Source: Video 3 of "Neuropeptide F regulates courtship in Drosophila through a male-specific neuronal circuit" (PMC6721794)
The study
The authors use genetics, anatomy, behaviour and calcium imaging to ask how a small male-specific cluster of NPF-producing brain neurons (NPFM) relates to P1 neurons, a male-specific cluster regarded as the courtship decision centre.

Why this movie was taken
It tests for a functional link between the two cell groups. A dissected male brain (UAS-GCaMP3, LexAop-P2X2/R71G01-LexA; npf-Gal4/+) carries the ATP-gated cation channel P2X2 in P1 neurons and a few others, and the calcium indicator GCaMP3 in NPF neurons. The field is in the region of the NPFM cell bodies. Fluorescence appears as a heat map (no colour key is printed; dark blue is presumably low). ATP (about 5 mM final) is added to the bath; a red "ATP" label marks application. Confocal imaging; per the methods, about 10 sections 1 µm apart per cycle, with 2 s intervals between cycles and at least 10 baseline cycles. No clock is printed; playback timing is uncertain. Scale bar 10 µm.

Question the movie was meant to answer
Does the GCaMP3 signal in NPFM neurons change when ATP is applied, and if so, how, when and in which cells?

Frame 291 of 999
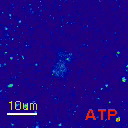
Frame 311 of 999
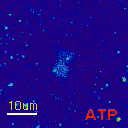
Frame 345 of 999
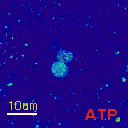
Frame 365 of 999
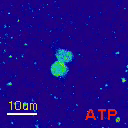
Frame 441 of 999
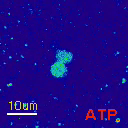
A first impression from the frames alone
Both visible NPF neurons rise, peak and turn down almost together after ATP to R71G01/P1 cells. Seen: after a flat or slowly fading baseline, GCaMP3 climbs throughout both somata from about frame 291-311, peaks near 365-398 and is falling in both by 427-441. Surrounding specks do not rise with them. Known: P2X2 expression is directed to P1 and a few other R71G01 cells, so ATP should depolarize those first. Inference: a shared time course despite unequal amplitude fits common excitatory input, electrical coupling between the NPF cells, or simultaneous ATP arrival acting directly on both. It is the movie's main evidence that NPF neurons can be driven by R71G01 activity, but it does not separate these routes.

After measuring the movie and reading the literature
Two NPF neurons brighten together, dim at different speeds
After ATP is added to a fly brain carrying an ATP-opened channel in courtship neurons, two neighbouring NPF neurons brighten and peak at nearly the same time but one dims faster; the paper already plots these curves, and in its second comparable movie the cells do not brighten in step.

First, what is missing or adverse. No experiment found in the paper blocks synaptic output or tests coupling between NPF cells, and neither can be tested from movies. The one other movie of NPF somata argues against synchrony as a rule: in Video 4, three cells reach half-rise at cycles 43.5, 46.6 and 54.2 (similar).

In the main movie the observation is real for 2 of 2 clearly visible somata in one brain. Both hold a flat or fading baseline, start to brighten about 16 cycles after the ATP label, peak about 36 cycles after it, and turn down. Half-rise differs by 0.3 cycle and peak by none that can be measured. Injecting shifts shows that a lag of one cycle would have been seen. Specks as a group and background do not rise with the cells, and regions limited to the far halves give the same timing, so general focus change and blur between neighbours are unlikely causes.

"Together" ends soon after the peak. The lower cell reaches half of its response about six cycles before the upper one. Cells and specks all finish below baseline, so bleaching or focus may contribute to this.

That NPF cells respond to R71G01 activity rests on the group data, not on this movie. Brains without the LexA driver change by 10% against 119% with it, and a P1-restricted split driver gives 115% against -7%. These make native ATP responses unlikely. Responses vary, however: the split-driver median is 33%, and its example trace jumps at once rather than ramping. Channel expression in the NPF cells is not excluded by driver-less controls, though NPFM somata show no evident R71G01 signal at low magnification. The authors' "directly" relies on GRASP and dendritic markers; a relay remains open.

Shared timing is weak evidence for electrical coupling. The authors note that ATP diffusion varies; a slow common ramp would make driven cells look synchronous at a few seconds per cycle. This is an inference: ATP was not measured.

The paper already plots the finding. Fig. 6A-B shows what appear to be these two cells, with overlapping rise, aligned peaks and faster decay of cell 2, and Fig. 6-figure supplement 1 shows the staggered cells of Video 4. The text does not discuss synchrony. The first reader's observation stands, and its list of routes was fair, but controls largely remove direct ATP action on native receptors, and "main evidence" overstates one brain. Little is left as new; score low.

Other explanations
1. Relay through other neurons rather than P1 directly onto NPF cells: about 0.3, contained within the best explanation. No test excludes it.
2. P2X2 made in the NPF cells through R71G01 (about 0.05). Driver-less controls do not exclude it. Against: split-P1 drive also works, and in Fig. 5-figure supplement 2C the arrowed NPFM somata look green without evident R71G01 magenta, though at low magnification and with the Gal4, not the LexA, version. Fig. 5D cannot settle it because anti-GFP also labels NPFM cells there.
3. Electrical coupling as the main cause (about 0.05). For: half-rise lag under one cycle; residual correlation 0.17 before and 0.39 during the response, which shared motion could also give. Against: different decay here and lags of 3, 8 and 11 cycles in Video 4. Weak coupling stays possible.
4. Direct ATP action through native receptors (about 0.03). Against: controls of 10% and -7%.
5. Drift, focus or display artefact for the rise (about 0.02). Against: specks, background and far halves. For the late decay, bleaching or focus is not excluded.
Remainder (about 0.1): mixtures or causes not considered.

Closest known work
PMC6721794 (opened; the source) is the nearest: same experiment and same curves in Fig. 6B. What is left is only a comparison the text does not make (lag sizes, and that Video 4 is staggered), readable from its own figures. 
PMC8538064 (opened by keyword): feeding/courtship choice, tyramine and P1; the returned passages contain no NPF-cell imaging. 
PMC12636603 (opened by keyword): male connectome; no match for NPF. 
PMC7609064 (not opened; abstract opening): sleep-regulatory neurons downstream of P1, a different target. 
Searches 20-24 and 29 gave no other paper on synchrony or coupling of these cells.

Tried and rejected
Speck-based drift tracking: a speck jumped onto the ATP label; redone with soma tracking, same timing. Bleed between cells: rejected with far halves. General brightening: rejected with 46 specks and background. Too little sensitivity to see a lag: rejected by injected shifts. Synchrony as a general feature: came out against in Video 4 under two trackings and with far halves. Half-fall in Video 4 for cells 1 and 3 depends on tracking (93 and 89; not reached by the end), so only cell 2's faster fall (about 70) is used. Video 5: four P1 neurite regions half-rise at cycles 69-70, three half-fall at 84-86 and one at 105; fixed regions, no drift correction, so suggestive only. An earlier keyword search mixed many words and was too weak for a null; repeated in a check.

